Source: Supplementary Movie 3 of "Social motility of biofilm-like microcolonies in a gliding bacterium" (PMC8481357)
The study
The authors grow the soil bacterium Flavobacterium johnsoniae, a rod-shaped species without flagella or pili whose single cells move over surfaces by gliding, in small drops of medium under fluorinated oil on patterned glass. They film the drops for many hours and compare wild type with mutants to ask how cells organise and move as a population.

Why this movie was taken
It is part of the mutant analysis. The strain carries a transposon in gldD, which encodes a lipoprotein needed for gliding and for the type IX protein secretion system. Wild type and another mutant were filmed in the same way. This is a single panel of bright-field time lapse at 6× magnification, with no fluorescent marker. A 2 µl drop, nominally 2 mm across, was inoculated at about 10^7 CFU/ml at 0 h and kept at room temperature. It was filmed from 6 to 24 h after inoculation, one frame every 5 min. No clock or scale bar is seen in the first and last frames.

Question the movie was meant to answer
How does a culture of the gldD mutant develop over this period, and do its cells form any multicellular structures or show collective movement?

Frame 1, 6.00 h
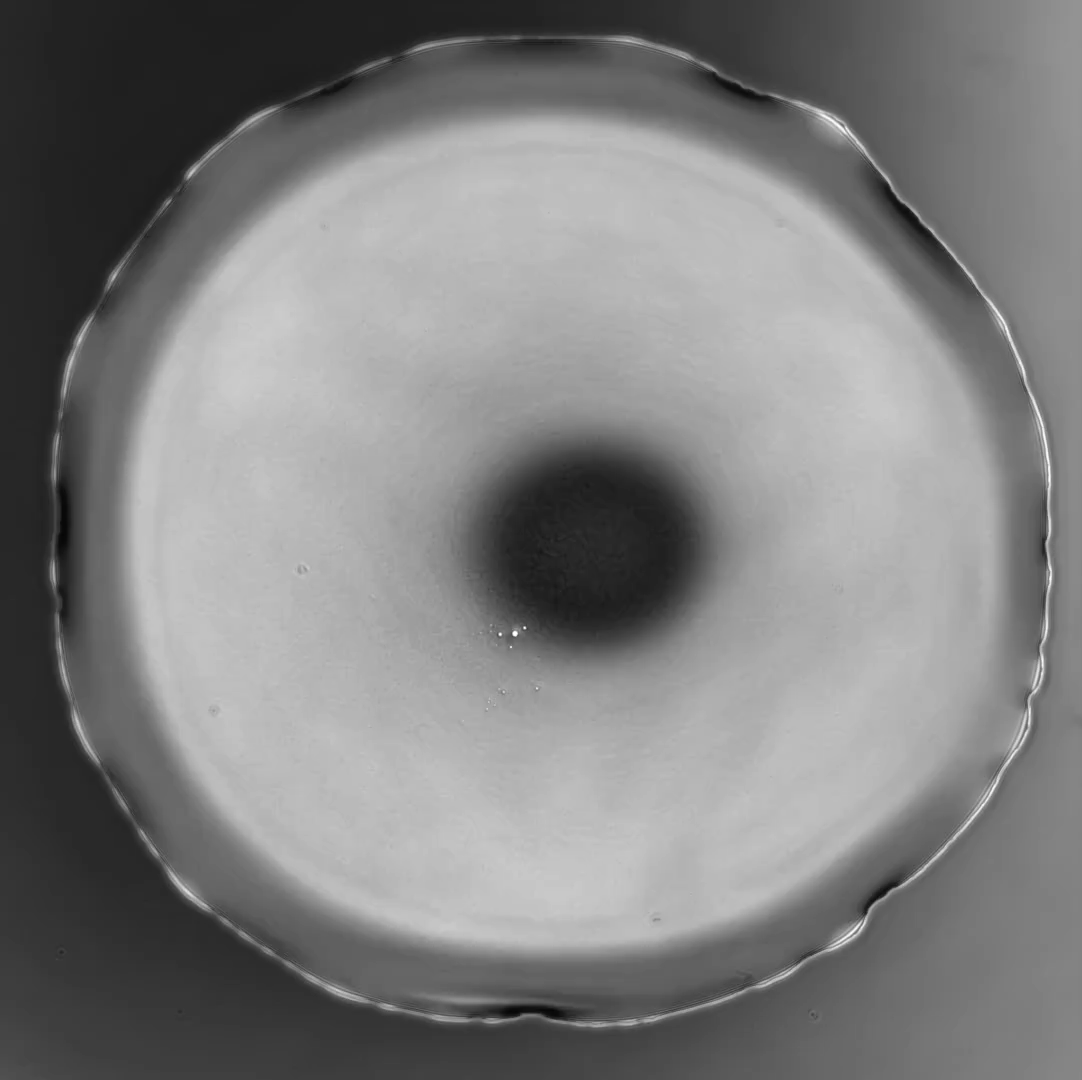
The culture is a closed population of *Flavobacterium johnsoniae* in a drop of medium, held on glass and capped by oil, which limits evaporation while letting oxygen through. The inoculum works out at about 20,000 rods. In wild-type cells, a motor in the cell envelope, powered by the proton gradient, drives adhesins such as SprB along the cell surface; where they grip the glass, the rod glides. The type IX system exports those adhesins, along with many enzymes. Losing GldD should therefore stop gliding and also strip the surface of secreted adhesins, so any defect in group behaviour could come from lost movement, lost stickiness or both. The movie asks whether cells that can still divide can build or move anything together.

At 6 h the population is still sparse or dispersed: the medium is nearly even, with only a faint fine grain that may be individual cells, and no clumps or films are evident. A few refractile beads near the centre are too round and bright to call microcolonies, and are probably tiny oil droplets or debris. The dark central disc and shaded rim most likely come from light refracting through the curved drop, not from dense growth. One frame cannot show movement.

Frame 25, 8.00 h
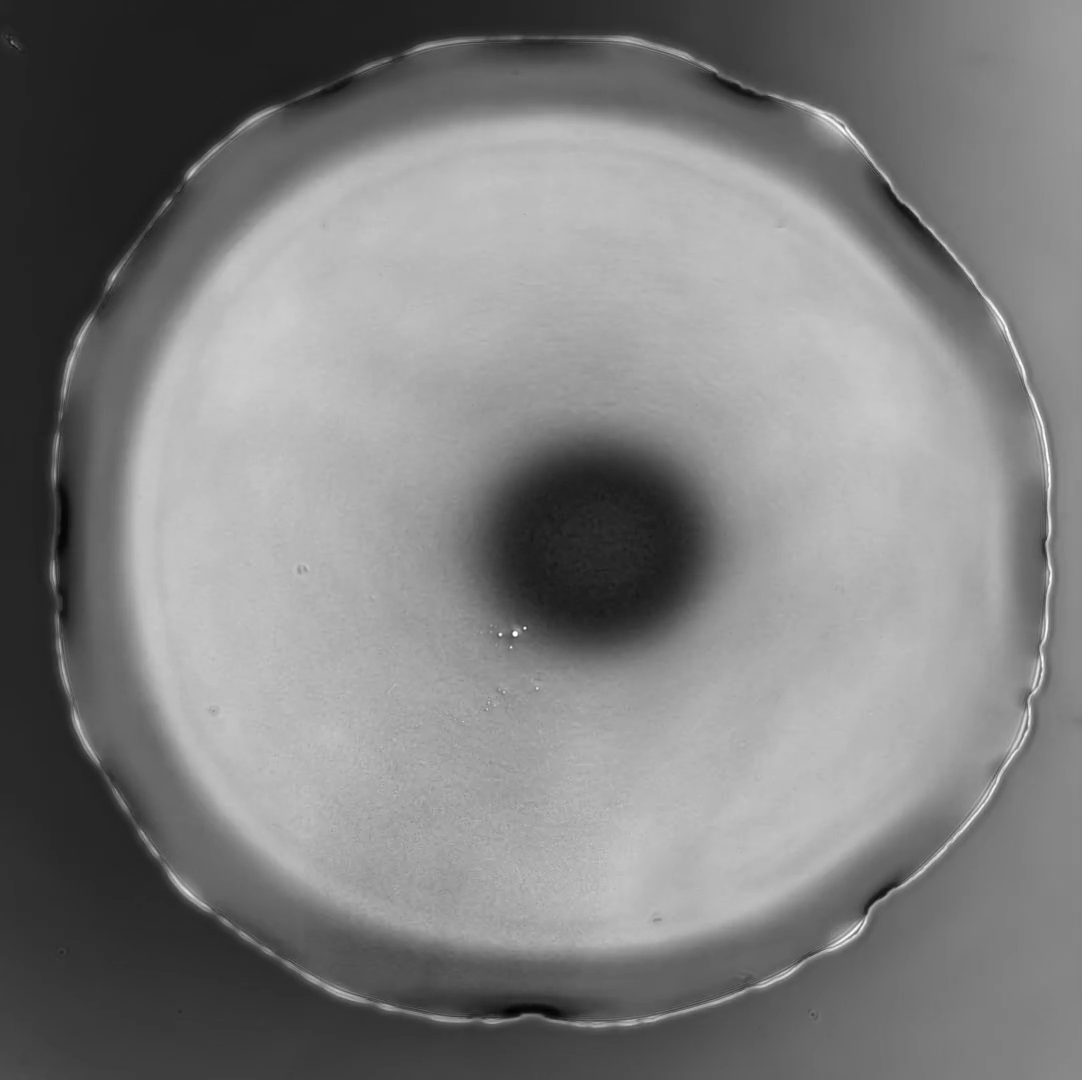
The mutant cells are collecting in one loose pool against the drop's margin, while the rest of the drop stays almost clear. Fine grain appears there from about 6.3 h, and by 8 h the pool is a rounded lobe reaching from the rim toward the beads. It removes about 11% of the light, against about 1% or less on the opposite side. Grain this fine fits many separate rods. Division probably supplies part of the increase, since GldD is needed for gliding and secretion but the cells should still be able to grow. Cells settling or drifting in from elsewhere would darken the pool too, so the growth rate cannot be read from it.

Growth alone does not explain why cells gather on one side. Rods without flagella or gliding cannot travel there themselves, so settling on a slightly tilted floor or slow circulation in the drop is the likely cause. From about 7.3 h a faint, wandering darker seam runs along the pool's midline, which favours currents converging there. The pool has a soft edge and no clumps or streams within it, so nothing yet points to cells sticking together or moving collectively. The beads have neither grown nor moved, which supports reading them as inert.

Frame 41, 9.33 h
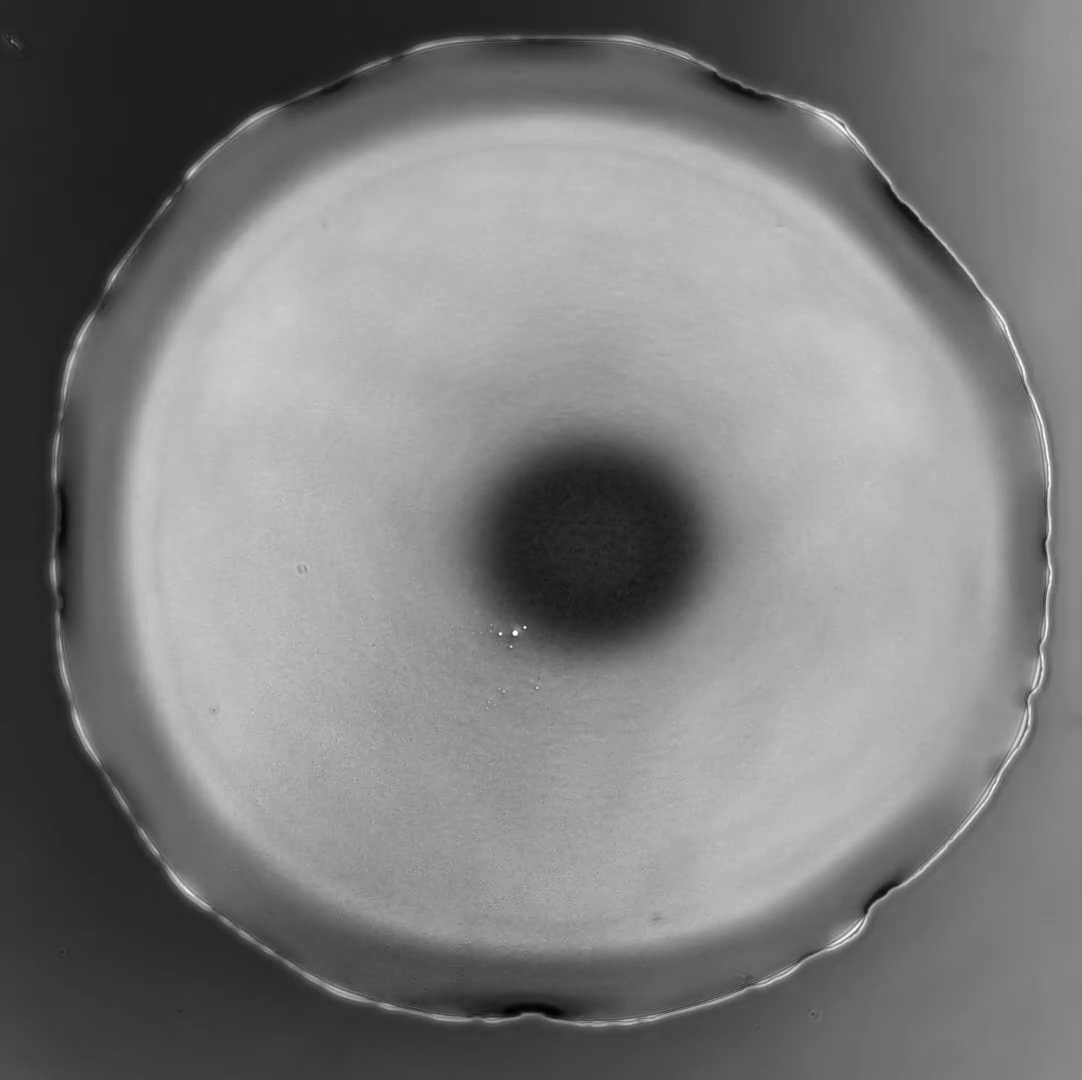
The mutant cells keep accumulating in the same pool against the margin, which grows wider and denser instead of mixing into the rest of the drop. By 9.33 h the pool removes nearly a fifth of the light and spans about 100 degrees around the centre at mid-radius, while the opposite side has lost only about 1%. Its flanks advance at only a few micrometres per minute, so division inside the pool and a continuing slow supply of passive cells could both feed it.

At about 8.4 h one flank shifts outward within five minutes and the faint seam along the midline blurs, then re-forms by about 8.8 h. A mat of cells glued together should not rearrange and recover like this; separate rods carried by a current that wavers would. Neither needs gliding. The grain stays fine, with no clumps, films or streams inside the pool, so the cells are crowded but show no sign of aggregating. The main beads stay in place and do not enlarge, as expected of inert material.

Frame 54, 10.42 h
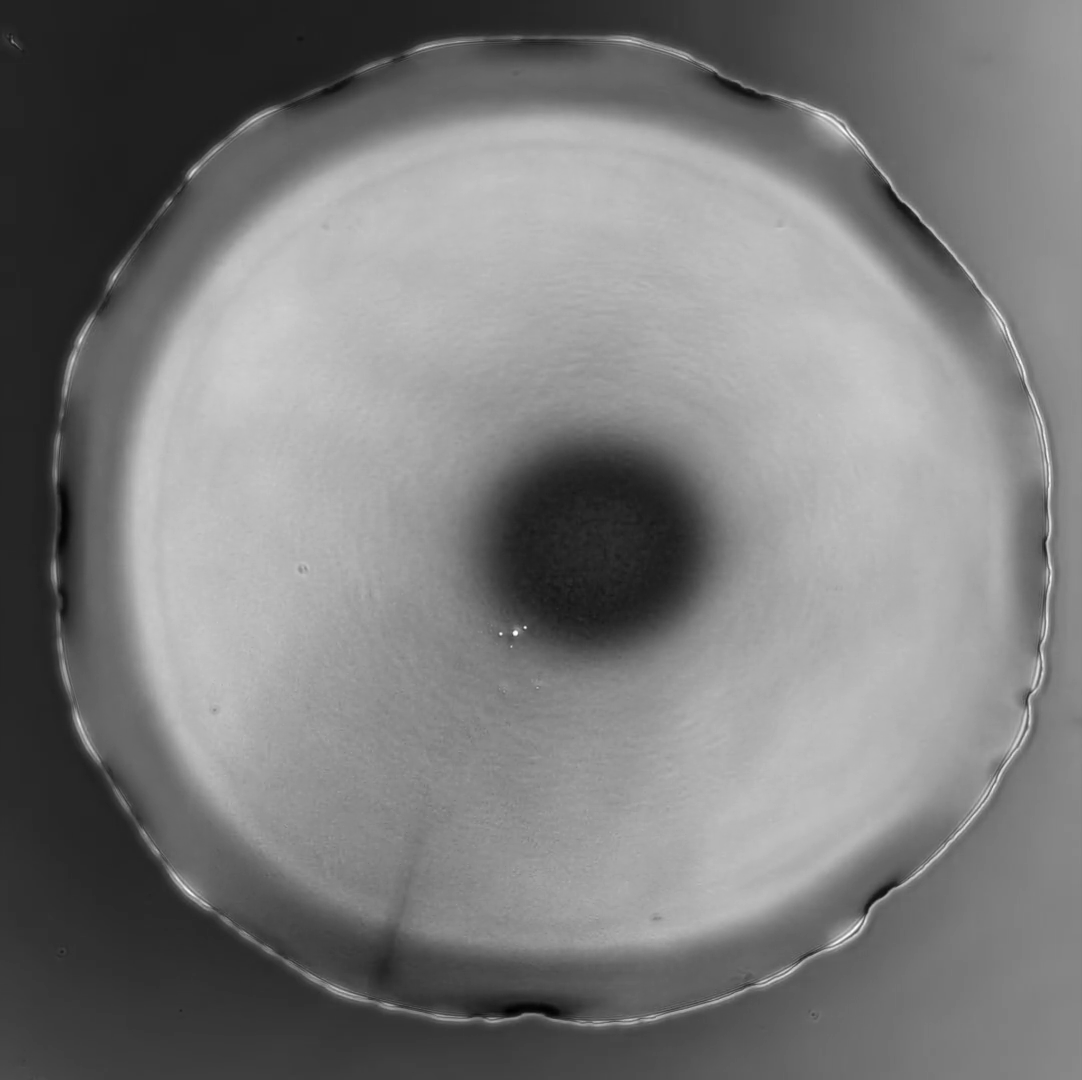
The pool of mutant cells is suddenly drawn tighter, most likely by a stronger converging flow. Between 10.25 and 10.42 h its flanks pull in while its light loss rises from about 23% to 26%, and the faint seam on its midline becomes a sharp, dark streak. Light loss averaged over the drop hardly changes in those ten minutes, so existing cells are being concentrated; division is far too slow. A streak lying on the midline of a nearly symmetrical pool fits two opposing currents that meet there and pile up passive rods. Until then the seam was weak and wandered along the margin, most visibly from about 9.5 h. A fold in a cell layer at the oil-medium interface could look similar, but would not by itself explain why the whole pool contracts.

Elsewhere, the grain around the centre has gradually become fine ripples that curve around it. These may be cells arranged by circulation or collecting as a thin layer at the curved oil interface, but the drop's lensing could stretch the grain too. No discrete clumps are visible, and movement of this kind needs no gliding.

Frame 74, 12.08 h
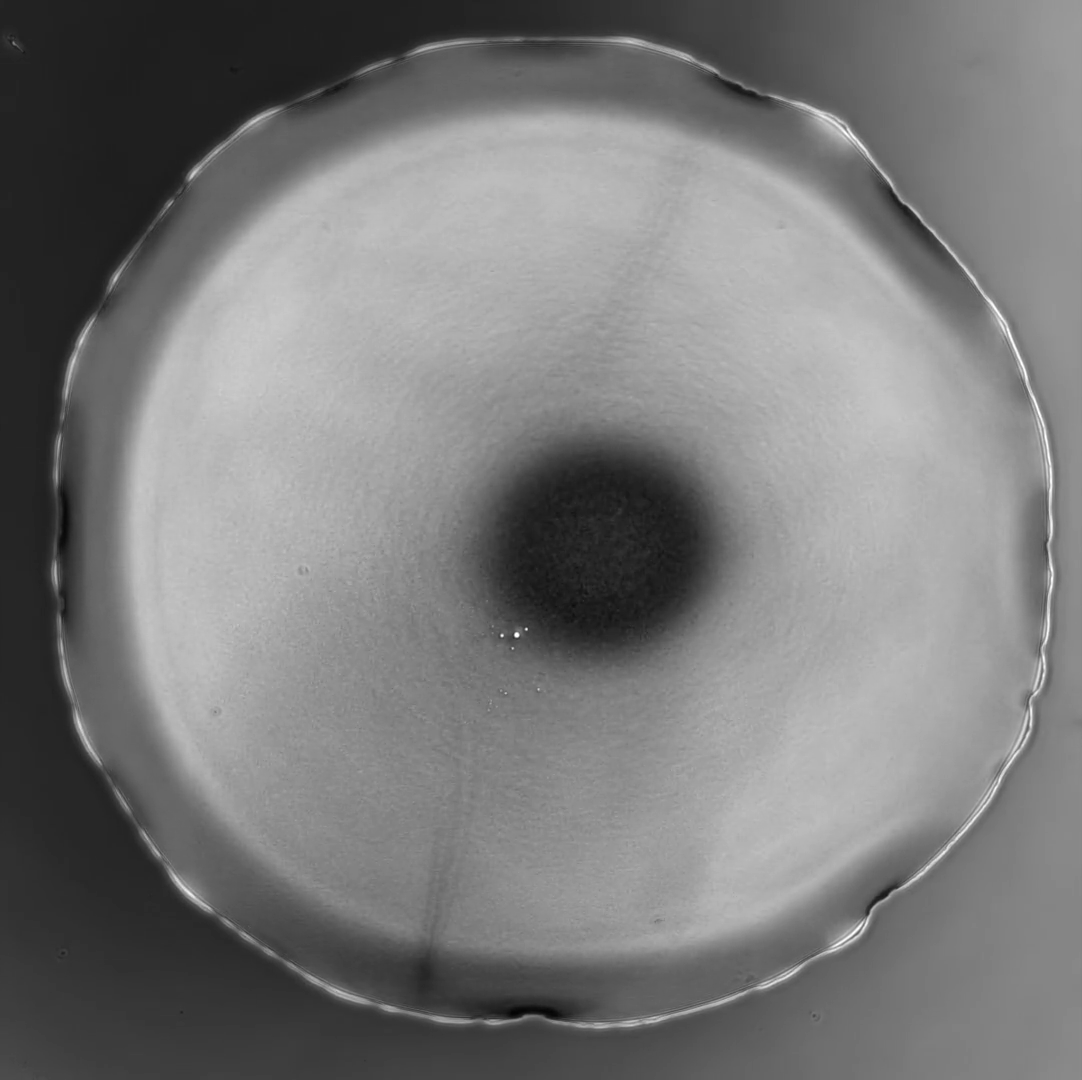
The mutant culture is being organised along a line across the drop, most likely by slow flow carrying passive cells. The shadow from the rim shifts a little along the margin, mainly before 10.67 h, then lengthens toward the centre and separates into two faint parallel strands. From about 10.67 h a second, weaker streak forms on the opposite side, and by 12.08 h the two nearly line up through the centre. A fixed object or scratch would not do this. Opposing currents could gather cells where they meet, but a cell layer at the oil interface being pushed into a fold remains possible.

A darker, grainier wedge around the first streak, with fairly clear flanks, suggests one circulating region holds more cells. The grain and curved ripples also become stronger and more widespread, consistent with continued division. No compact aggregates form and the main beads stay put, so this large-scale pattern is not evidence that cells are gliding or actively assembling.

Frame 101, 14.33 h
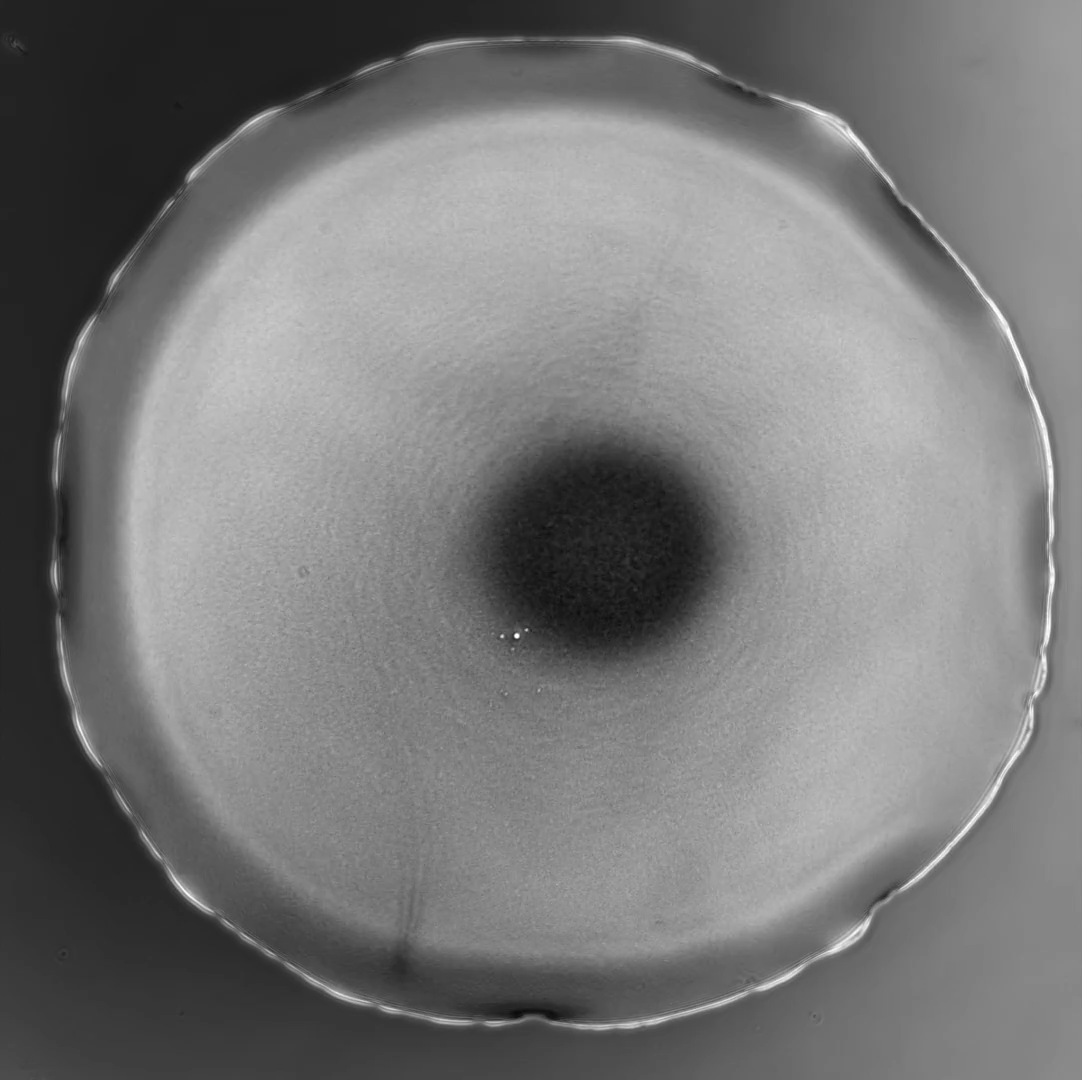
The mutant culture now thickens outside its dense pool, but the pool itself persists. The pool holds at about 28% light loss, while the rest of the drop, nearly clear until 11 h, rises from about 3% at 12.08 h to about 7% by 14.33 h. The pool's flanks therefore soften and merge outward, and its sharp border is lost by about 13.2 h. Continued division, with some cells leaking out of the pool, would do this. Light loss over the whole drop climbs to about 14% and is levelling off, which may mean that growth is slowing.

The streak that formed second stays clear until about 13.5 h, then weakens to a faint trace. The first moves a little along the margin and shortens, but remains strong. Cells bound by adhesion or matrix should have kept a coarse, fixed pattern, so the streaks still fit passive cells gathered by shifting currents, although a relaxing fold in an interfacial layer is not excluded.

Fine arcs around the centre become clearer by 14 h, partly through an imaging step also present in the wild-type film. No clumps or travelling groups are visible, so the culture still shows no cell-driven organisation.

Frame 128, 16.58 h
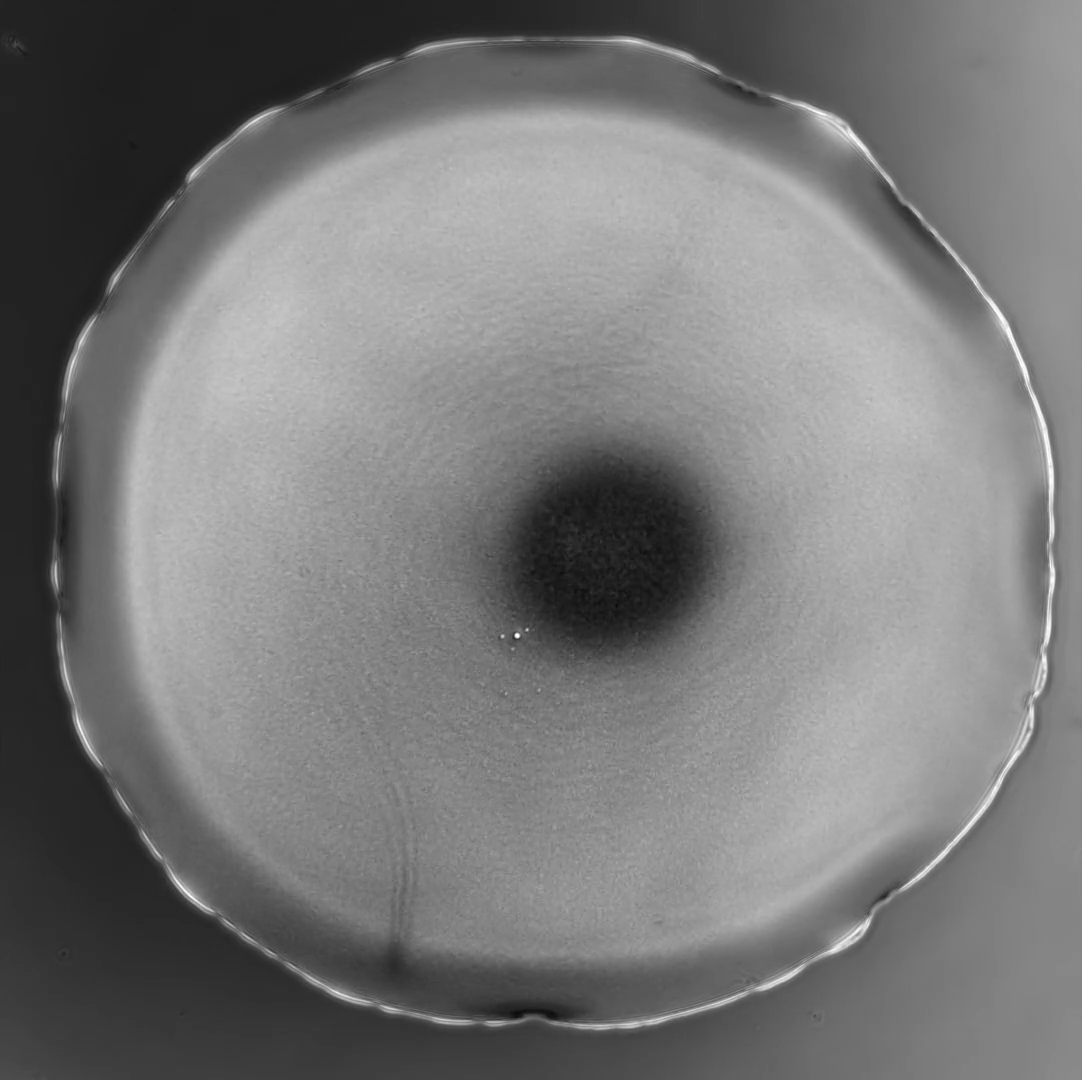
The mutant culture has stopped thickening measurably, and its dense pool at the margin stays in place with a streak on its midline. Light loss averaged over the drop remains near 14% from about 14.5 h, with about 28% in the pool and 8-9% elsewhere, as expected if growth has slowed or stopped, though bright-field loss is not a cell count. The streak on the opposite side revives near 15.0-15.3 h and is still traceable at 16.58 h. The one rooted at the margin lengthens inward, fades briefly near 15.5 h, and by 16.58 h bends as two or three fine parallel strands. This flexing rules out a rigid object and fits passive cells held in a steady but wavering current. Evenly nested strands could equally be wrinkles in a thin cell layer at the oil interface, so weak cohesion there cannot be excluded.

The dark centre shrinks by about a fifth, mostly after 15.8 h, while the drop's outline stays fixed. The dark centre also shrinks in the wild-type and fjoh_0352 films, so this is not a trait of losing GldD; slight flattening of the drop or a change in surface tension could do it. The grain remains fine, with no compact aggregates or travelling groups.

